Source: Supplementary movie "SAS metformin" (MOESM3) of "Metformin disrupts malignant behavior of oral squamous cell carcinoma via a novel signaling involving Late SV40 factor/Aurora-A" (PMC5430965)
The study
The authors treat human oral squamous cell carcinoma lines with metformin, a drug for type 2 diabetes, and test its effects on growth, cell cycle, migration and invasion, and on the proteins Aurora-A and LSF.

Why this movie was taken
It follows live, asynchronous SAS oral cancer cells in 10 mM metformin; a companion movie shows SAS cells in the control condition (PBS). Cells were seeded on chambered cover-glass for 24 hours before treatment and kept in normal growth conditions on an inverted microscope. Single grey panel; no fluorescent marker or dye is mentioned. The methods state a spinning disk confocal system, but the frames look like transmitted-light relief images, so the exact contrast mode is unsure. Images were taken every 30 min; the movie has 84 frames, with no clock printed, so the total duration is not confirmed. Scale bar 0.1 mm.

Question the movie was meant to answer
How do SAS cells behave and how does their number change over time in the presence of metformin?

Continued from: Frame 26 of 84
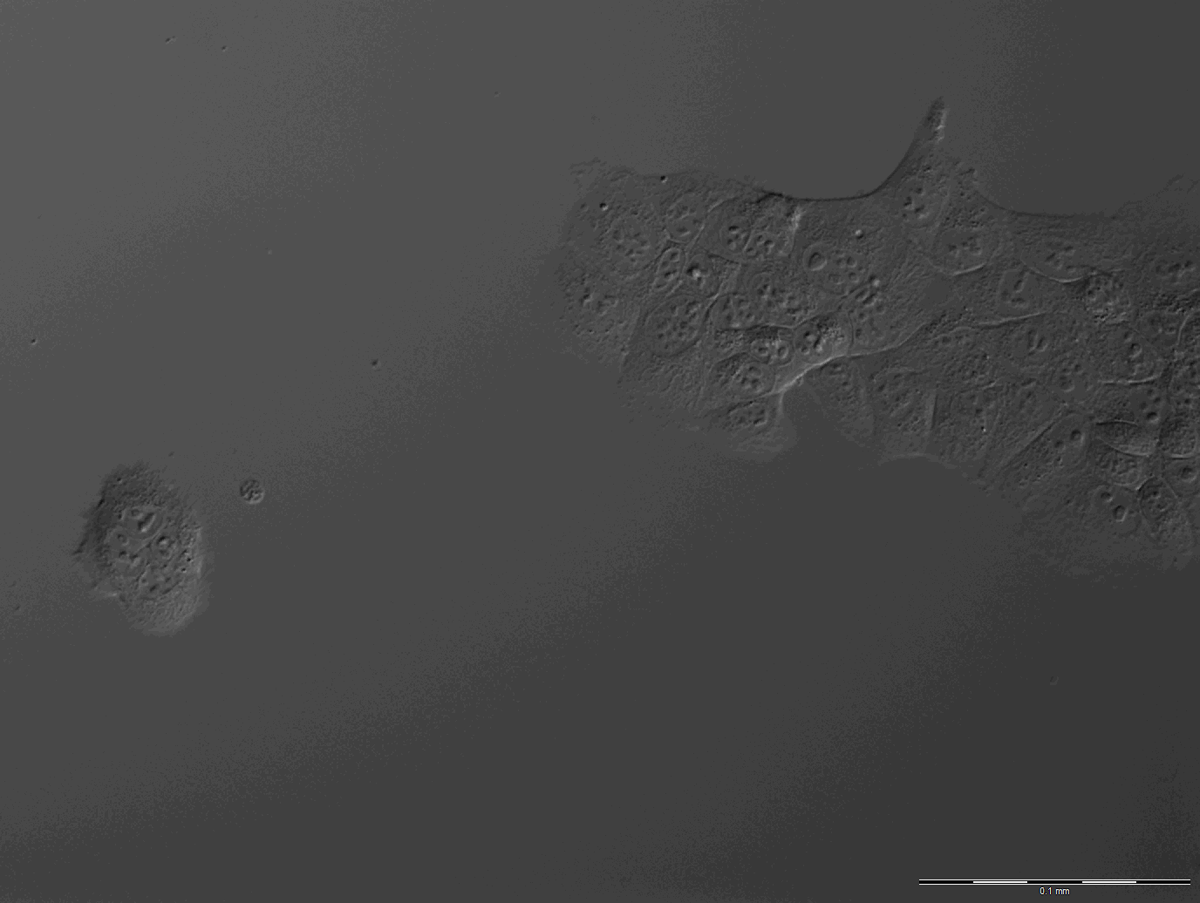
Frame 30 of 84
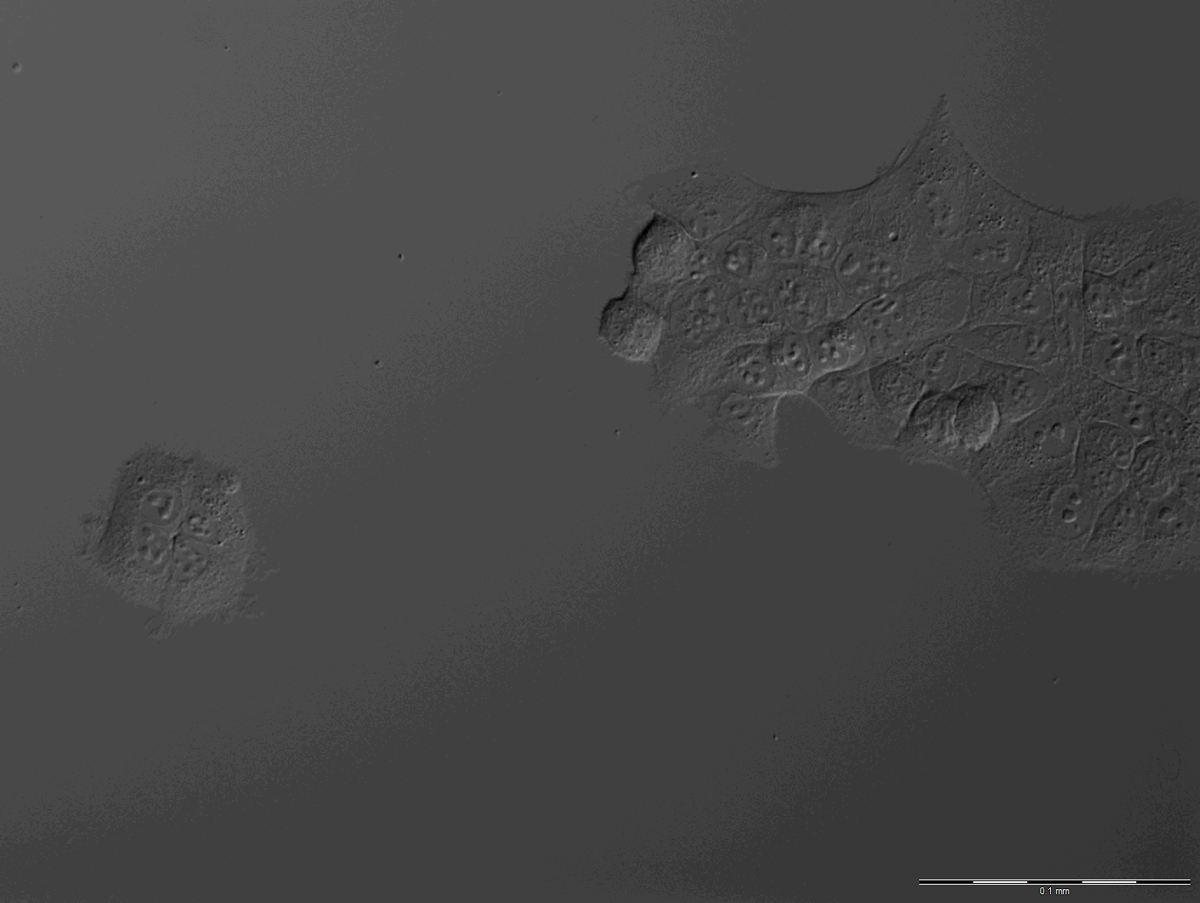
The most fully followed division so far takes place in a neighbour of the earlier daughter that stays flat beside the notch. The cell rounds to about 20 µm within half an hour, stays round into the next frame, then cleaves into two balls of about 15 µm that begin flattening against each other. Rounding to separation takes roughly 1 to 1.5 hours, so metformin causes no long mitotic arrest here. Aurora-A function was evidently sufficient; entry rate across the population remains unknown.

At the sheet's free end, two flat rim cells give way within half an hour to domed bodies about 22 µm wide, and the upper corner pulls back. They look larger than the fresh daughters and each stands where one flat cell lay, so two cells losing adhesion, by contraction or mitotic entry, seem likelier than one very fast division.

The long-outstretched spindle cell has flattened into a broad triangle tethered at its tip. The four-cell island spreads, meets the small fragment again and carries it at its margin, its four nuclei now around a shared junction. At about 14.5 hours, proliferation continues.

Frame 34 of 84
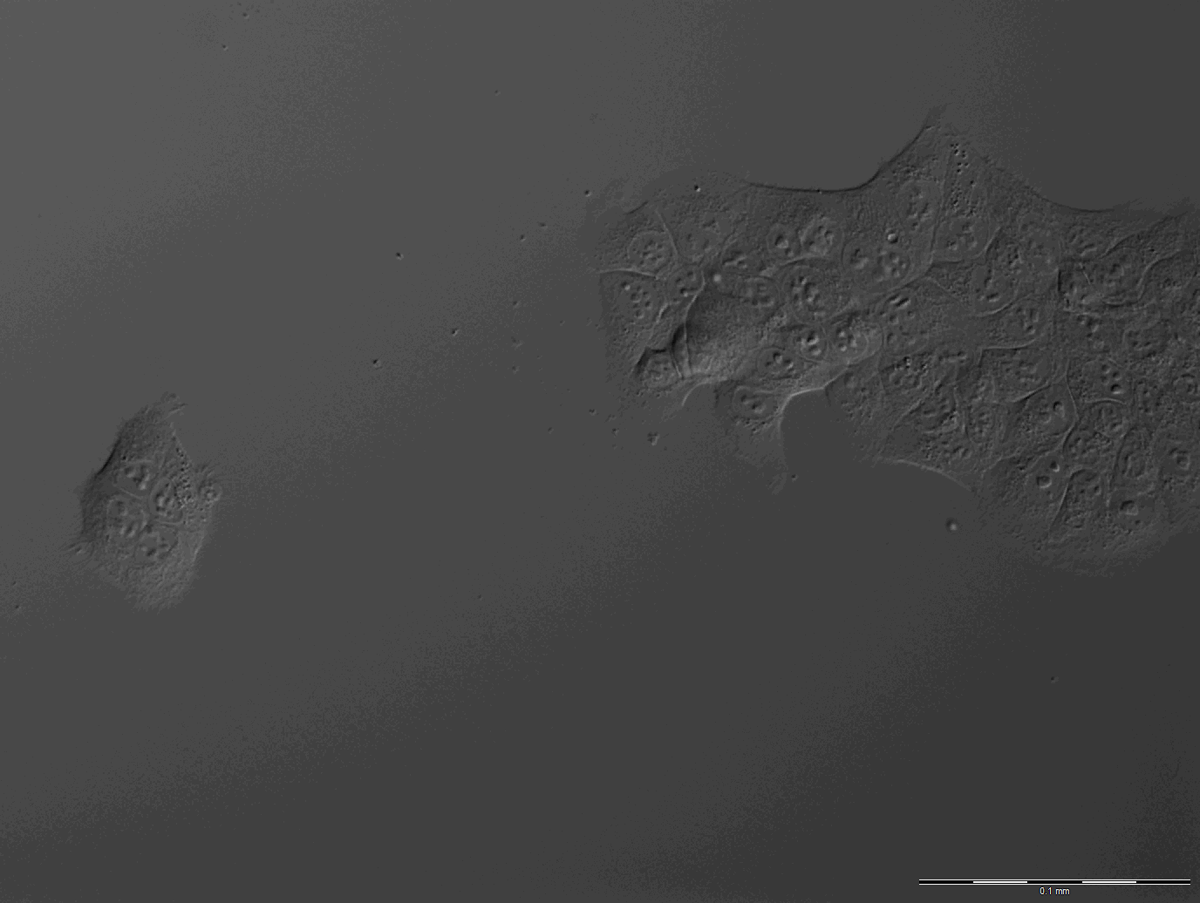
Both domed cells at the sheet's free end complete mitosis after about 15–15.5 hours in metformin, which resolves the earlier puzzle. The lower one tightens into a smooth ball about 19 µm wide within half an hour, and in the next frame it has cleaved into two bodies of roughly 13 µm. Over the same hour the upper one flattens, first parted by a ridge, then as two cells with separate nucleolated nuclei facing each other across a straight new junction where a single nucleus had been. Both pass through promptly, so entry and exit from mitosis are not blocked here.

The lower pair begins respreading within another half hour. A broad dome then rises beside a small wedge-shaped cell; it looks larger than either daughter ball, so it is a neighbour, either pulled up or entering mitosis in its turn. The daughters beside the notch have settled into the sheet. Another cell in the large island rounds briefly, then leaves small, raised cells, another candidate.

The free end respreads, while the triangular cell's tip withdraws about 7 µm. The four-cell island narrows again, with four nuclei and the fragment attached. Metformin has not abolished cycling.

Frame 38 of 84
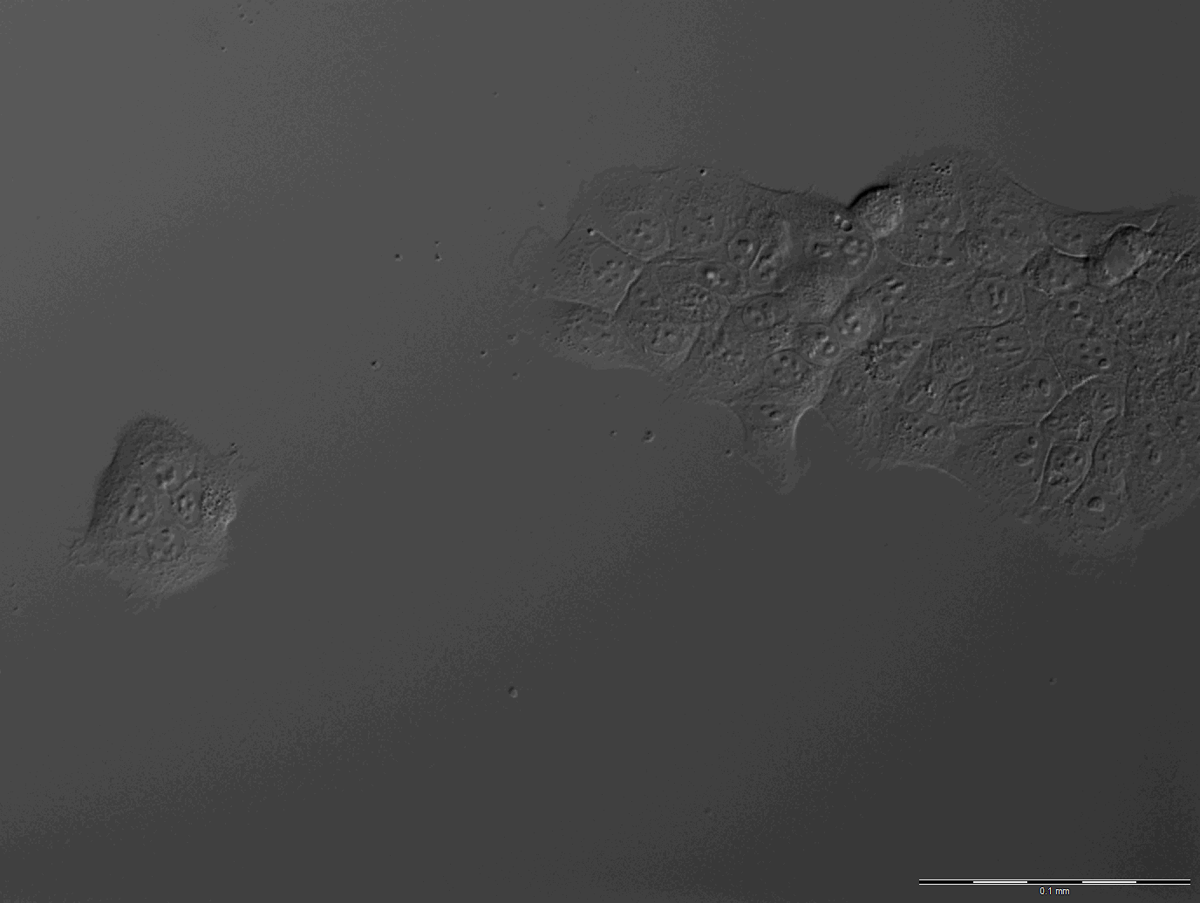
The heap at the sheet's free end relaxes within half an hour, so SAS cells here either pull on one another and let go or finish another quick division. The small wedge-shaped cell balls up to about 15 µm, then the neighbouring dome gives way to a sphere of roughly 19 µm, with a deep groove and a crumpled edge beside a second raised cell. Half an hour later all are flat, nucleated cells, one with a finely granular nucleus. The dome's nucleoli were already lost, which fits mitosis, but in the crowd I cannot assign daughters. The recent daughters probably had not fully settled and were pulled on again.

With the heap resolved, the free end advances about 25 µm over bare glass, probably through renewed lamellar protrusion.

At the upper rim, the triangular cell's tip blunts and the taut arc beside it is lost in the last half hour, as a granular ball about 18 µm wide rises there. Another cell rises in the large island. In both, the nucleoli vanish half an hour before rounding, so both are strong mitotic candidates.

The four-cell island broadens, keeping four nuclei and granular material at its margin. At about 18.5 hours, adhesion and motility persist in metformin.

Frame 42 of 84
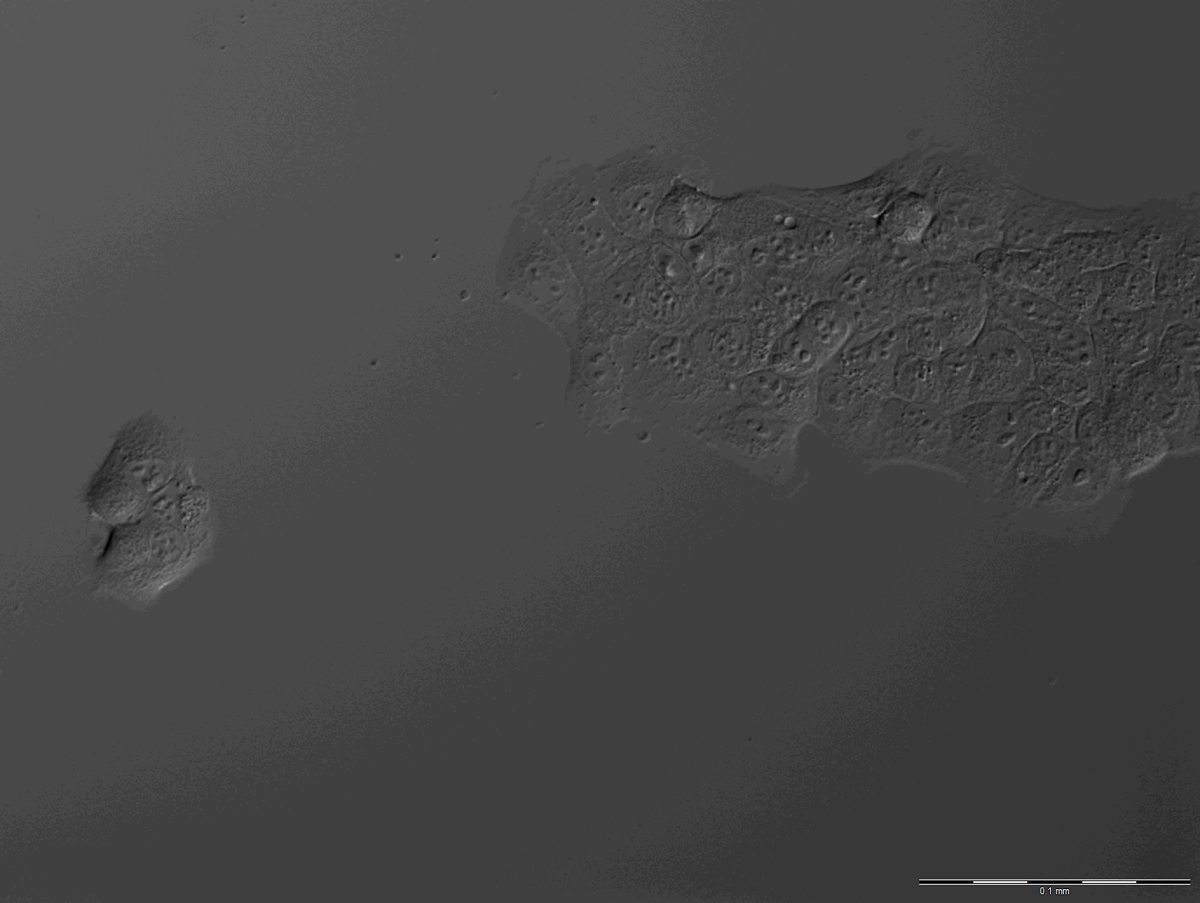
SAS cells keep dividing at about 19–20.5 hours in metformin, and the four-cell island now yields its first strong mitotic candidate. One of its cells rises from the flat sheet into a smooth dome about 20 µm wide within half an hour. In the next frame a deep notch opens beside it, while three nucleolated nuclei remain visible in its neighbours. The notch could be early cleavage or the cell pulling off the margin; daughters are not resolved.

At the joined sheet's upper rim, the granular ball cleaves: half an hour later two apposed balls of roughly 13–15 µm stand with a deep cleft between them, and they are flat within another half hour. A neighbouring cell with a large nucleus then rises beside them and rounds, probably entering mitosis itself, since fresh daughters would not do so this soon. Another cell rounds further along the rim. The large island's candidate flattens while a neighbour rises briefly; its daughters cannot be assigned, so division stays open there.

The free end spreads, and the lower rim between it and the notch advances about 20–25 µm, probably by lamellar crawling. The taut upper arc re-forms, so rim tension is rebuilt within an hour.

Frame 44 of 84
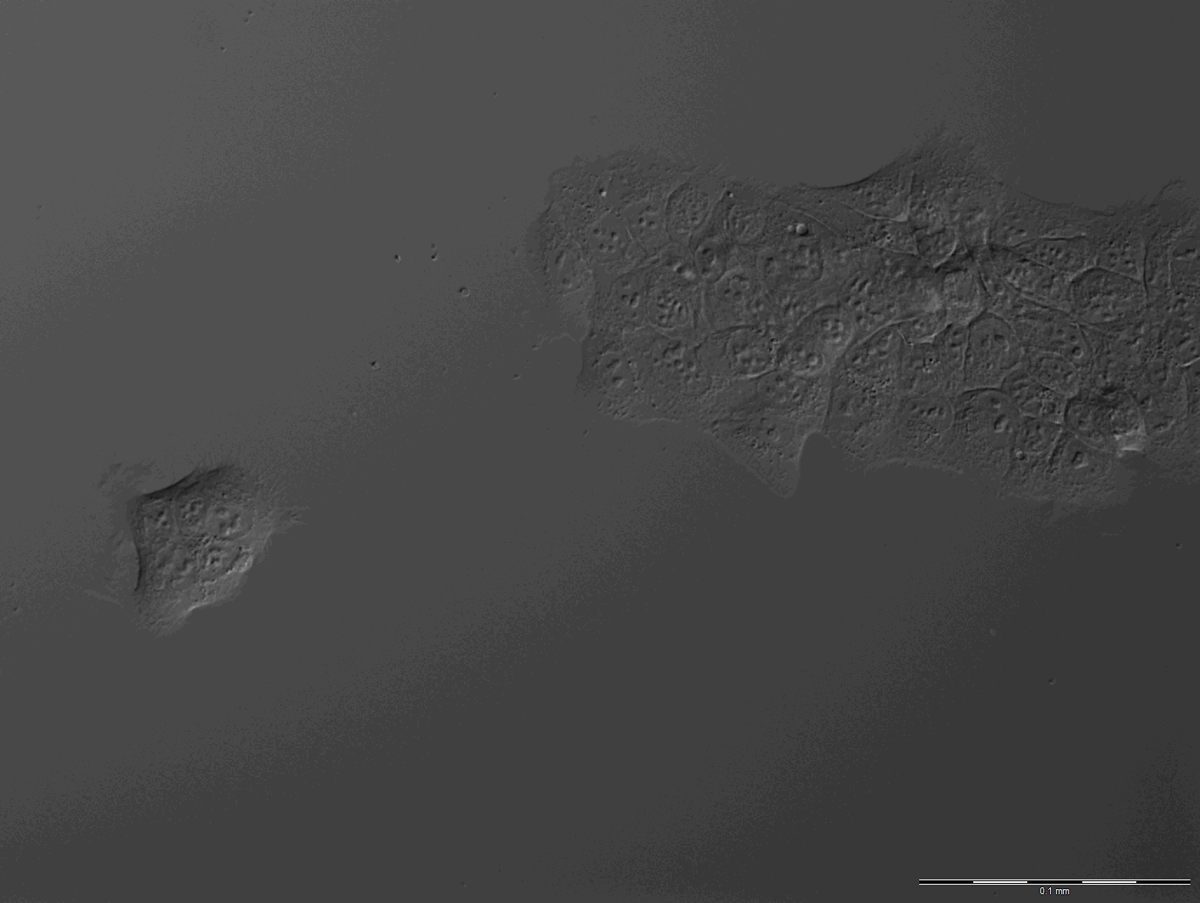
SAS cells are still finishing mitosis at about 21.5 hours in metformin. At the joined sheet's upper rim, the rounded cell at the end of the taut arc becomes two apposed balls of about 12 µm within half an hour. In the next frame, two flat cells with separate nuclei fill the site, so respreading after cleavage is fast. That end of the arc relaxes as they rejoin the rim, probably as new adhesions form. The other rounded upper cell probably divides at the same time: two smaller bodies with a dark groove between them take its place, one behind the other, and they are largely flat half an hour later.

The four-cell island probably divides too. Its dome and notch flatten within half an hour into two adjacent nucleolated nuclei, and about five nuclei can now be made out, though respreading could have exposed a hidden one. The island then moves about 20 µm toward the sheet, its rear contracting into a concave rim and leaving probable retraction fibres.

Inside the sheet, ridges converge on raised cells, suggesting contraction across junctions, though one is granular and could be entering mitosis. A cell near the large island's lower rim now rounds, a new mitotic candidate, while the free end retracts about 10 µm.

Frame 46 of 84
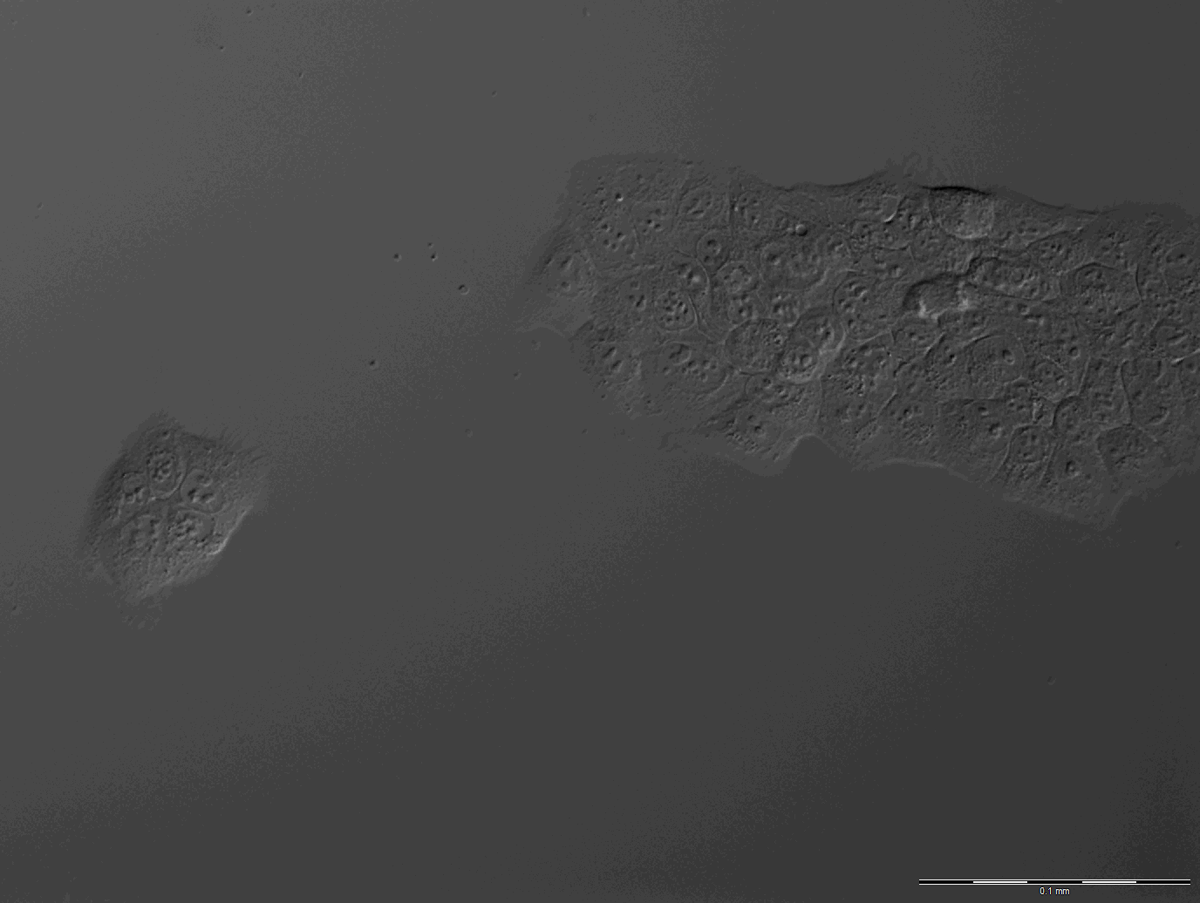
The small island now shows five distinct nucleolated nuclei in consecutive frames, including when it spreads nearly circular. This strengthens the case for a division, although an originally hidden nucleus cannot be ruled out. Its taut concave rear relaxes within half an hour as lamellae spread there, and the island shifts about 15 µm away from the sheet, reversing its last advance.

Inside the joined sheet, one raised cell becomes a compact ball with a granular central band, probably a metaphase plate seen edge-on. Half an hour later, a smooth, elongated body about 22 µm long occupies the site, as expected of a cell in anaphase or early cytokinesis, but no furrow or daughters are resolved. At the upper rim, another cell domes to about 22 µm as the edge withdraws nearly 20 µm, leaving probable retraction fibres. A fresh daughter would not re-enter mitosis so soon, so a neighbour rounding or a local contraction is likelier.

The large island's lower-rim candidate flattens without daughters I can assign, leaving contraction or division open. At about 22.5 hours in metformin, rounding and motility continue.

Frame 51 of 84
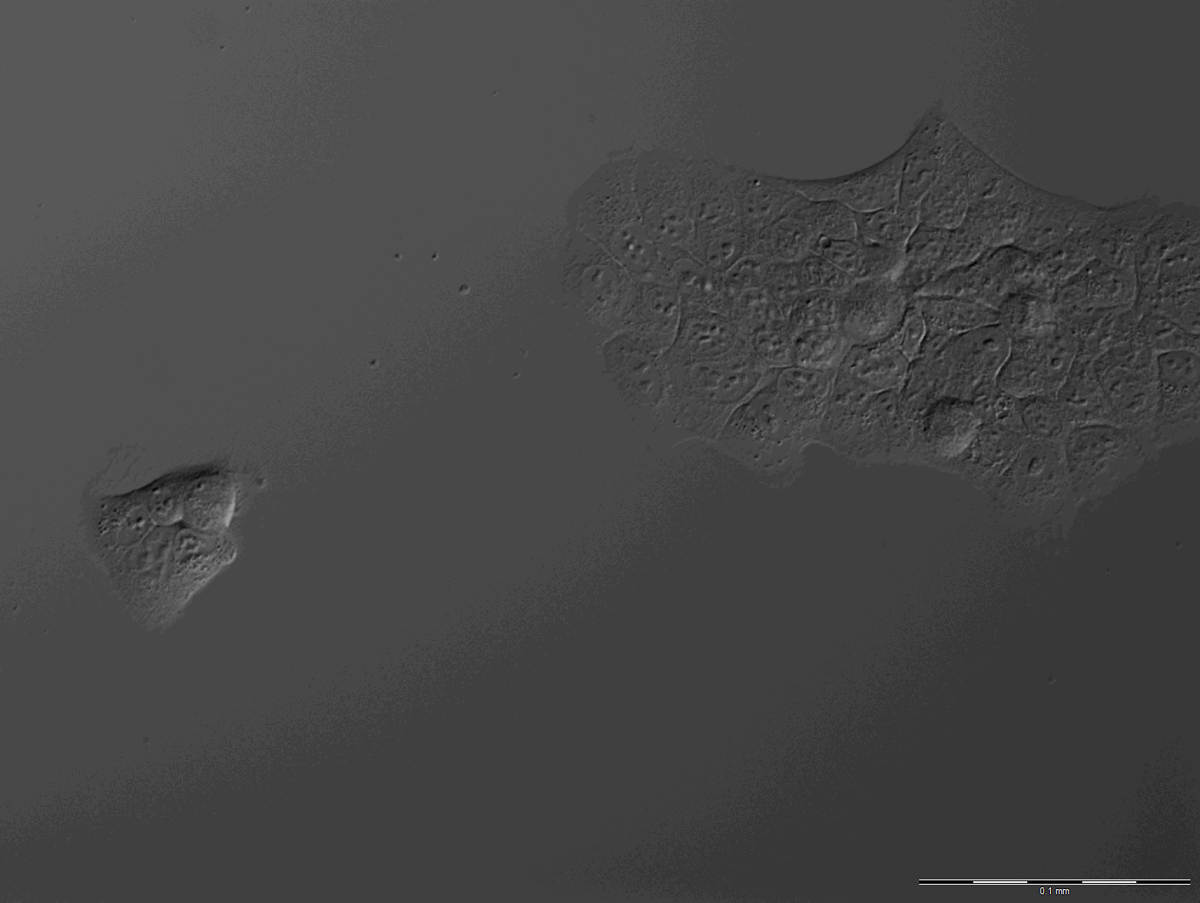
A SAS cell at the joined sheet's upper rim probably completes another division after about 23.5 hours in metformin. The domed cell stays round for at least half an hour, then two compact bodies of roughly 13 µm occupy its site and flatten within another half hour. This favours a neighbour entering mitosis over the contraction I considered last time. The interior body with the earlier band also finishes: within half an hour two cells face each other across a straight new junction, at least one with a granular nucleus that is still re-forming, so it too very probably divided.

Beside the rim division, the border pushes out about 20 µm into a pointed corner within an hour, then holds while deep arcs form either side, probably actomyosin cables pulling on a strong adhesion. Ridges inside the sheet converge on a smooth, rounded cell that has no visible nucleoli, and a granular cell rounds near the lower rim; both persist into the next frame, so both are mitotic candidates.

The small island keeps its five nuclei until, in the last half hour, one cell domes and the upper edge withdraws nearly 20 µm, leaving probable retraction fibres. At about 25 hours, contraction and probable division continue.

